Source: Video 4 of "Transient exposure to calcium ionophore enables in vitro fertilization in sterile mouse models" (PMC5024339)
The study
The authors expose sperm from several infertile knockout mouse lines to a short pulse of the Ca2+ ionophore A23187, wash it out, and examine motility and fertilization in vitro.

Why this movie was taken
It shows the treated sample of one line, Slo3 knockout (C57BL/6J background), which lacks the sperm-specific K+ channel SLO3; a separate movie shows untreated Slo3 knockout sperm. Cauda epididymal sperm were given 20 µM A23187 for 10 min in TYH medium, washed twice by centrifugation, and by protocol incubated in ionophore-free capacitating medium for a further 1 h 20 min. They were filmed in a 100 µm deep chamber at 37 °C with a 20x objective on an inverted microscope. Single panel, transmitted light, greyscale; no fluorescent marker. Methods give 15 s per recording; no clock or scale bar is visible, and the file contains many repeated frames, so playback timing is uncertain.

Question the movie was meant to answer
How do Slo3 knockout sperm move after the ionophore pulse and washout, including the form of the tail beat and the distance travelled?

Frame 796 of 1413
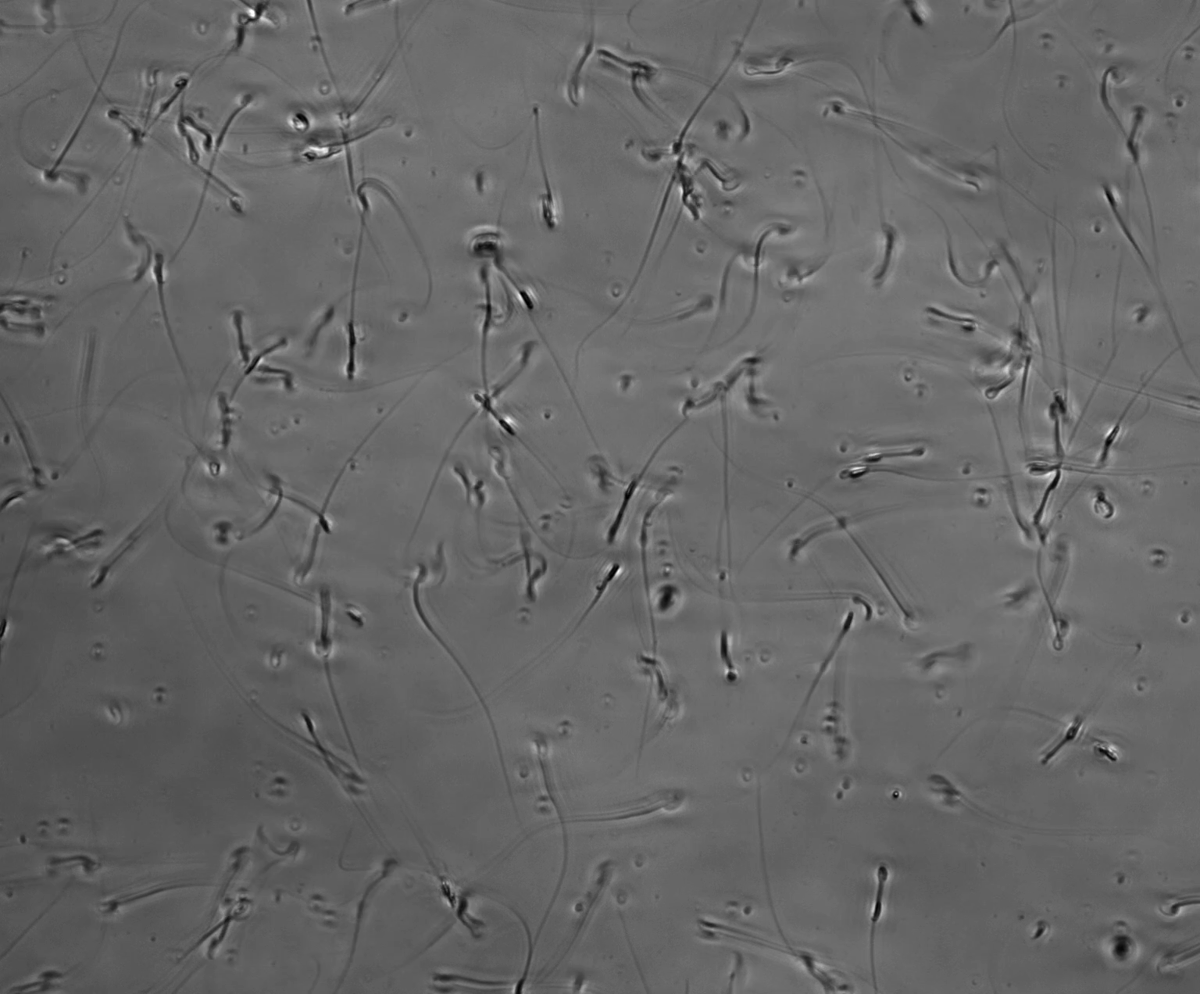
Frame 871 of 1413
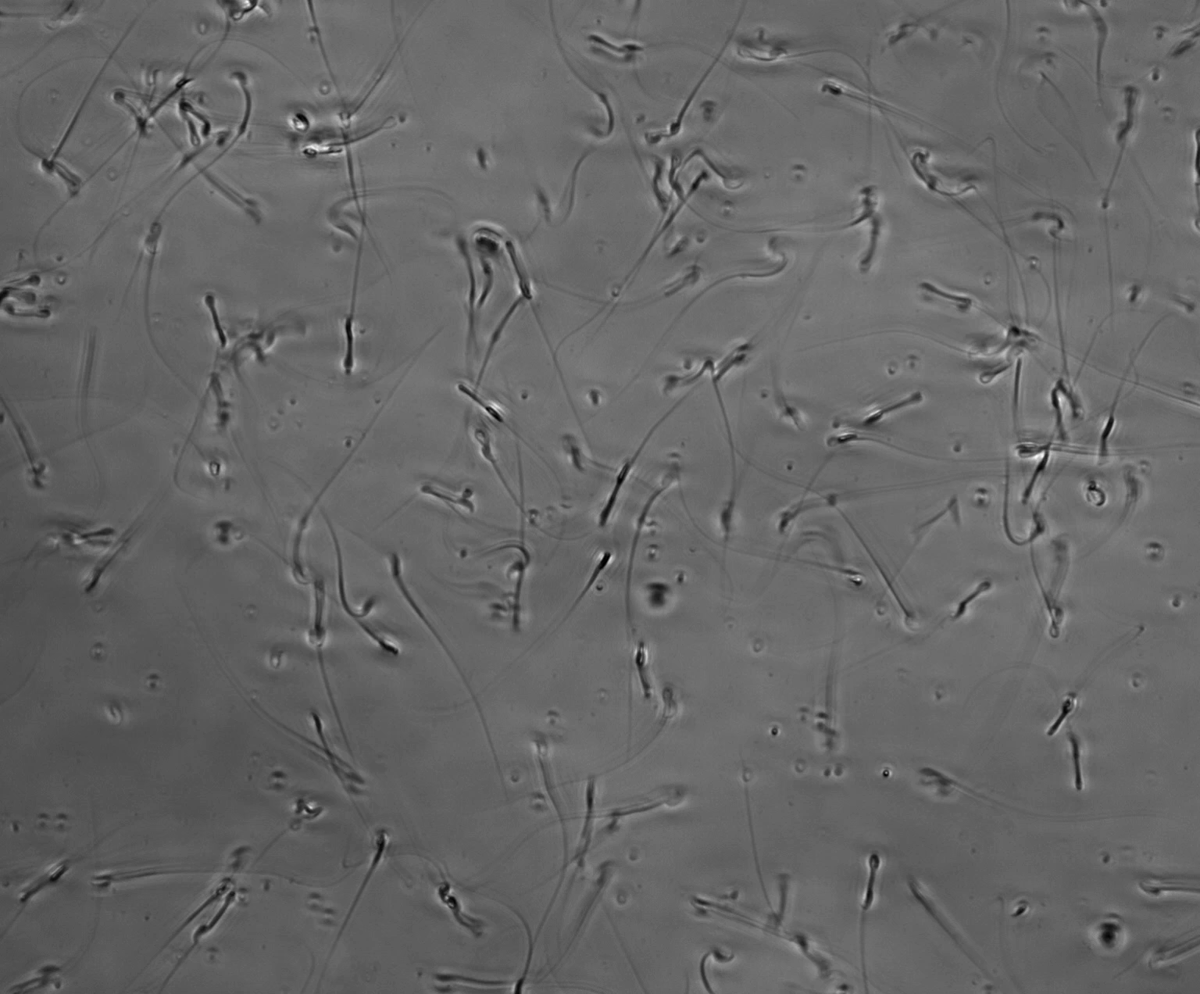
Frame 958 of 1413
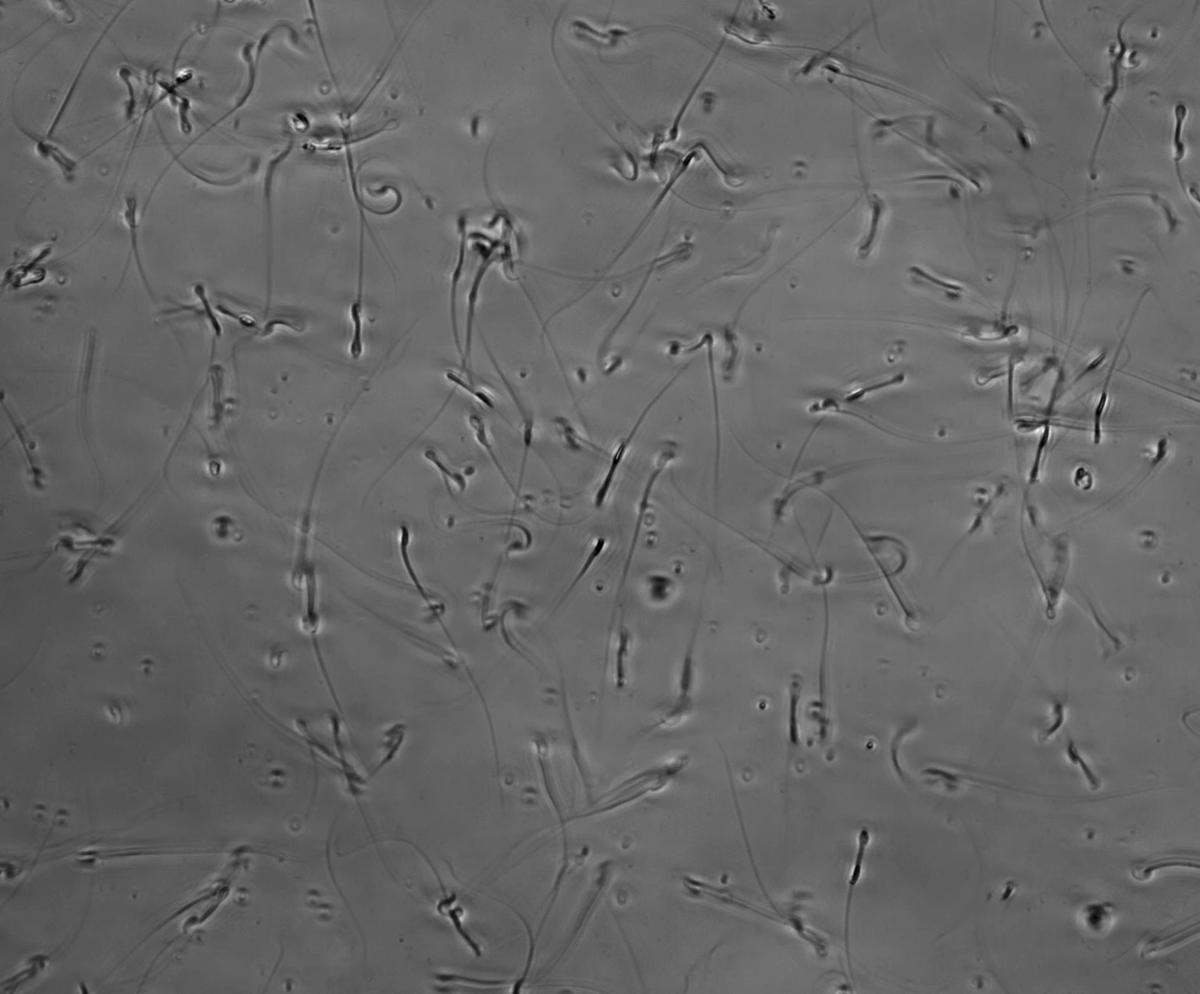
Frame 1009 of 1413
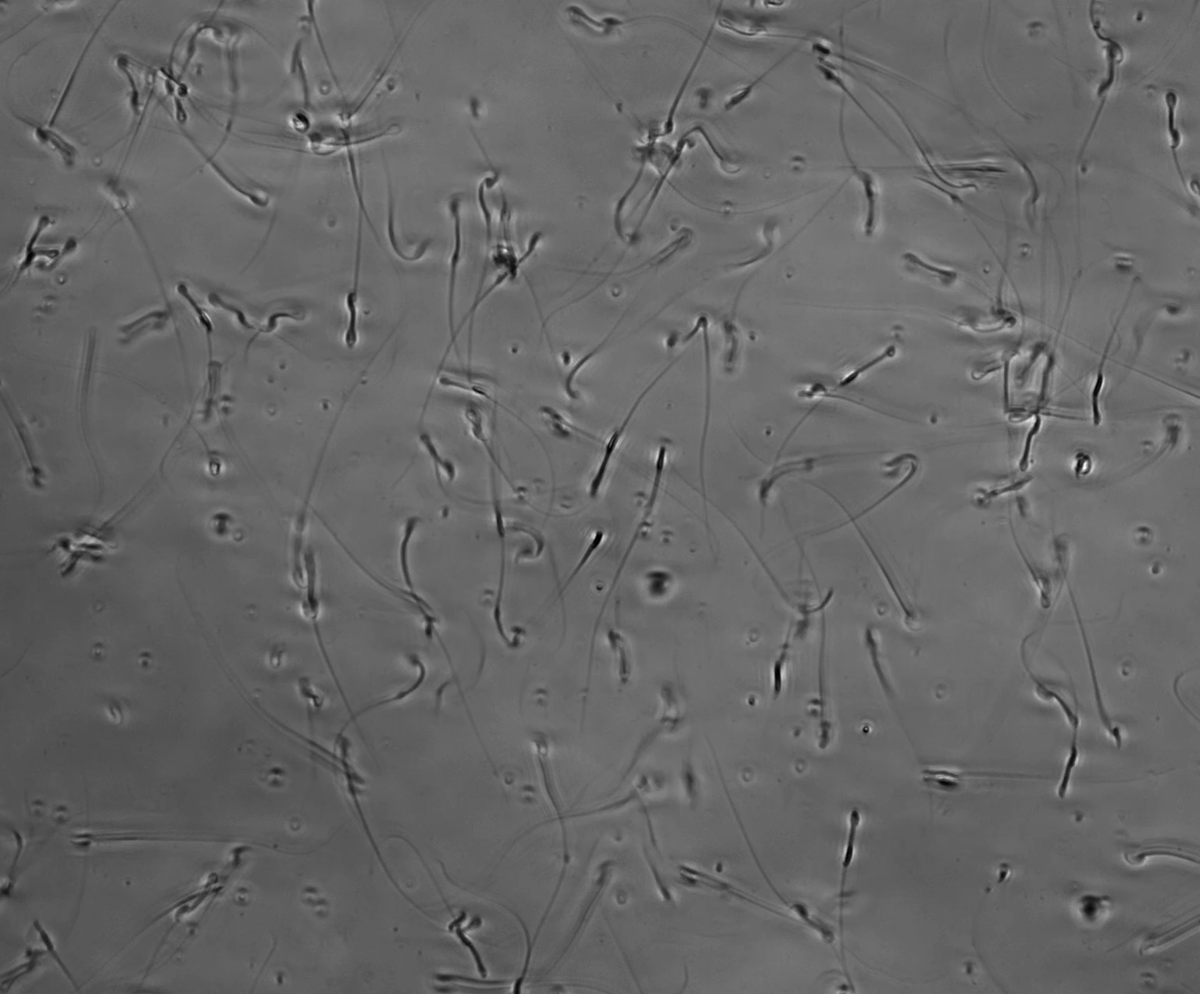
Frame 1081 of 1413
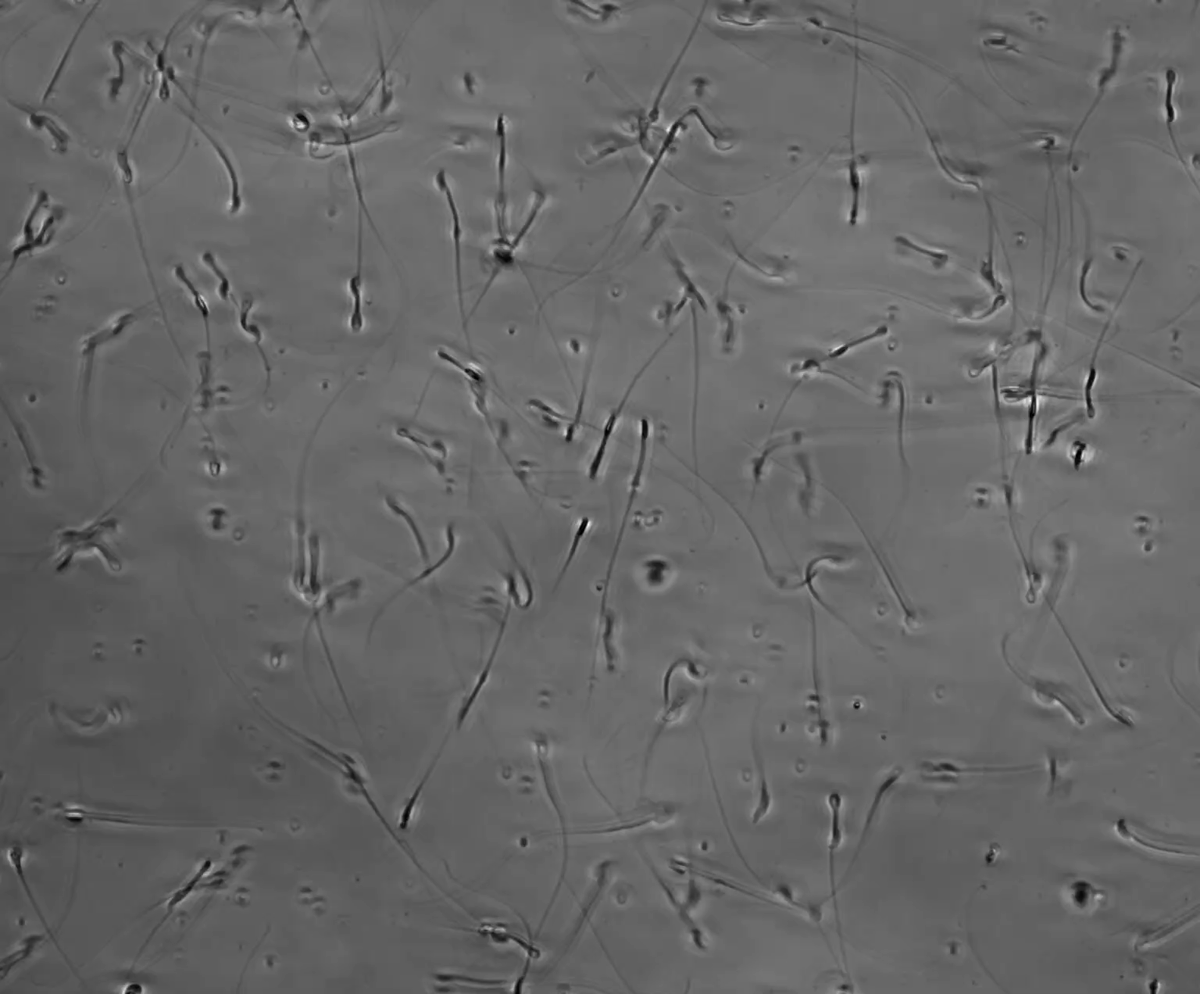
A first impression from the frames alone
A tethered sperm alternates between a straight state and a long-held arch to the same side, as a slow switch. In the contact sheets the front end is nearly straight at 685-766. It is arched to one side at 796-887, hooked but straighter at 927, and arched again at 958-967. It is straight at 1008-1129 apart from the brief opposite bend recorded at about 1030-1045, arched to the original side from 1162 through 1330, less arched at 1342, and straight at 1370-1411. The arch and straight phases each last well over a hundred file frames, about a second or more if the 15 s recording length holds. That is far slower than an ordinary beat. The notes described a two-sided cycle; the later frames show the same-sided arch returning and dominating. The straight neighbour shows no such switching in the same medium, so a bath-wide change is unlikely. Slow Ca2+ oscillations occur in sperm of other species, so a cell-autonomous Ca2+ or ATP rhythm after ionophore washout is possible, but that is a guess. Aliasing of a fast beat remains an alternative.

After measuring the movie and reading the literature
Stuck sperm bends slowly, one-sidedly, with rests
One stuck mouse sperm that seemed to switch between a straight and an arched posture is really making repeated one-sided bends of varying size with short rests, and one stuck sperm in the untreated movie makes similar slow one-sided bends, so the drug pulse need not be the cause.

What cannot be tested comes first: there is no calcium or ATP signal and no fast filming, and only one treated and one untreated cell could be traced. The cause of the movement is therefore open.

A sperm held by its tail shows its bending without swimming away. One such cell in the ionophore-treated Slo3-null movie was said to flip slowly between a straight state and a long-held arch. I looked at every distinct image instead of selected stills. The movie has 174, each repeated for about eight file frames, and the midpiece could be traced in 97.

Part of the claim holds. There are real straight rests: at 643-715 the angle varies by only 1.9 degrees. From 1162 to 1333 the midpiece always leans right, by 20 to 63 degrees. With a 15 or 20 degree cut-off this is one run of 24 images, about two seconds (seconds inferred).

A steady hold does not. The first arch falls nearly straight at 814 and again at 910-928, and the late arch is a series of bends that build and collapse, with a leading but untidy spacing near 40 file frames. One spread of angles fits better than two states, and at a 25 degree cut-off the runs are only 1 to 9 images. Widely spaced stills happened to catch many bends near their peaks.

The most useful control is the untreated Slo3-null movie. One of seven cells or crops examined there makes 13 slow bends to one side, 38 to 130 file frames apart. It is sampled finely enough to follow each bend, so its slow cycle is not aliasing. Thinned to the treated movie's rate, it changes by a similar amount per image. But its rests are less still, its bend is more kinked, and its angles do not exclude two states. Slow one-sided bending thus does not require ionophore, whereas the rests have not been matched. No second case was found in four more main-movie crops, or in seven crops from two other treated movies, though these were looked at by eye and sparsely.

The likeliest account is a slow, asymmetric, variable beat in a stuck sperm with short pauses, about 75%. Aliasing may still distort the treated cell's quicker bends. An ionophore-started rhythm is unnecessary.

The paper reports rescued hyperactivation and asymmetrical beating in general; Figure 3 and the supplement give population values only. The nearest paper opened, PMC5362262, already shows large midpiece bends in tethered mouse sperm after an A23187 pulse. What remains new is small: the bend-and-rest sequence of one cell.

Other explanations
1. Cell-autonomous Ca2+ or ATP switch after ionophore washout. For: 24-image biased phase, straight rests, human sperm switch behaviour with Ca2+ oscillations. Against: no two-state distribution in the treated cell; slow one-sided bends occur without ionophore in 1 cell; the human rhythm averages just over one cycle per minute, much slower. No Ca2+ or ATP was recorded. Probability 0.07 for the ionophore-linked form; an ionophore-independent rhythm is untested.
2. Aliasing of a fast beat. For: a beat above about 5.8 Hz would alias at the inferred image rate, and tethered mouse sperm average about 7 Hz in another study. Against: still runs of 6-10 images and a genuinely slow, well sampled cycle in the untreated cell. The treated cell cannot be resampled more finely, so this stays open for its 40-frame bends. Probability 0.12 that it accounts for the treated bends.
3. Passive pushing by neighbours, flow or drift. For: crowded, drifting field. Against: midpiece curvature changes while the neighbour and debris hardly move relative to each other. Probability 0.06.
Choosing widely spaced stills, many near bend peaks, explains why the hold looked steady; it goes with the best explanation.

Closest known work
Nearest: PMC5362262 (passages opened). Same: tethered mouse sperm after an A23187 pulse and washout, with large midpiece bends and, in a few null cells in high calcium, occasional pro-hook bends. Differs: CatSperz het or null, glued to coated glass, overlays of two beat cycles; no long bend-and-rest series in the passages read. What is left as new: one Slo3 KO cell followed for 97 images with one-sided bends and rests, and one untreated Slo3 KO cell with slow one-sided bends.
PMC8159377 (passages opened): tethered mouse sperm, intrinsic asymmetric mean shape, large cycle-time variability, about 7 Hz. Differs: faster, no ionophore.
PMC4354980 (passages opened): mouse sperm attach transiently; hyperactivated cells have extreme proximal curvature and a slower beat. Differs: wild type, free or held at the head base.
PMC8812456 (passages opened): Ca2+ oscillations with behaviour switching. Differs: human, free swimming, about one cycle per minute.

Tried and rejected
Two- and three-state fits for the treated cell (rejected by BIC); the same fit for the thinned untreated trace is inconclusive. Fixed-threshold dwell times are unstable: the late phase is one 24-image run at 15-20 deg but runs of 3-7 images at 25 deg. Whole-frame differences could not count distinct images in the untreated movie because of re-encoding noise and keyframes. Six further untreated crops: five were not repeats of the pattern; one (B) kept a bent midpiece that changed slowly and was not traced. Four further main-movie crops, three CatSper and four Adcy10 crops gave no clear second case at wide spacing. Target-cell frames before 628 were viewed, not traced, because neighbours overlap; arches at about 1-124 and straight stretches at about 130-244 are visible. The untreated angle is a darkness-weighted estimate in a fixed window, so drift is included.

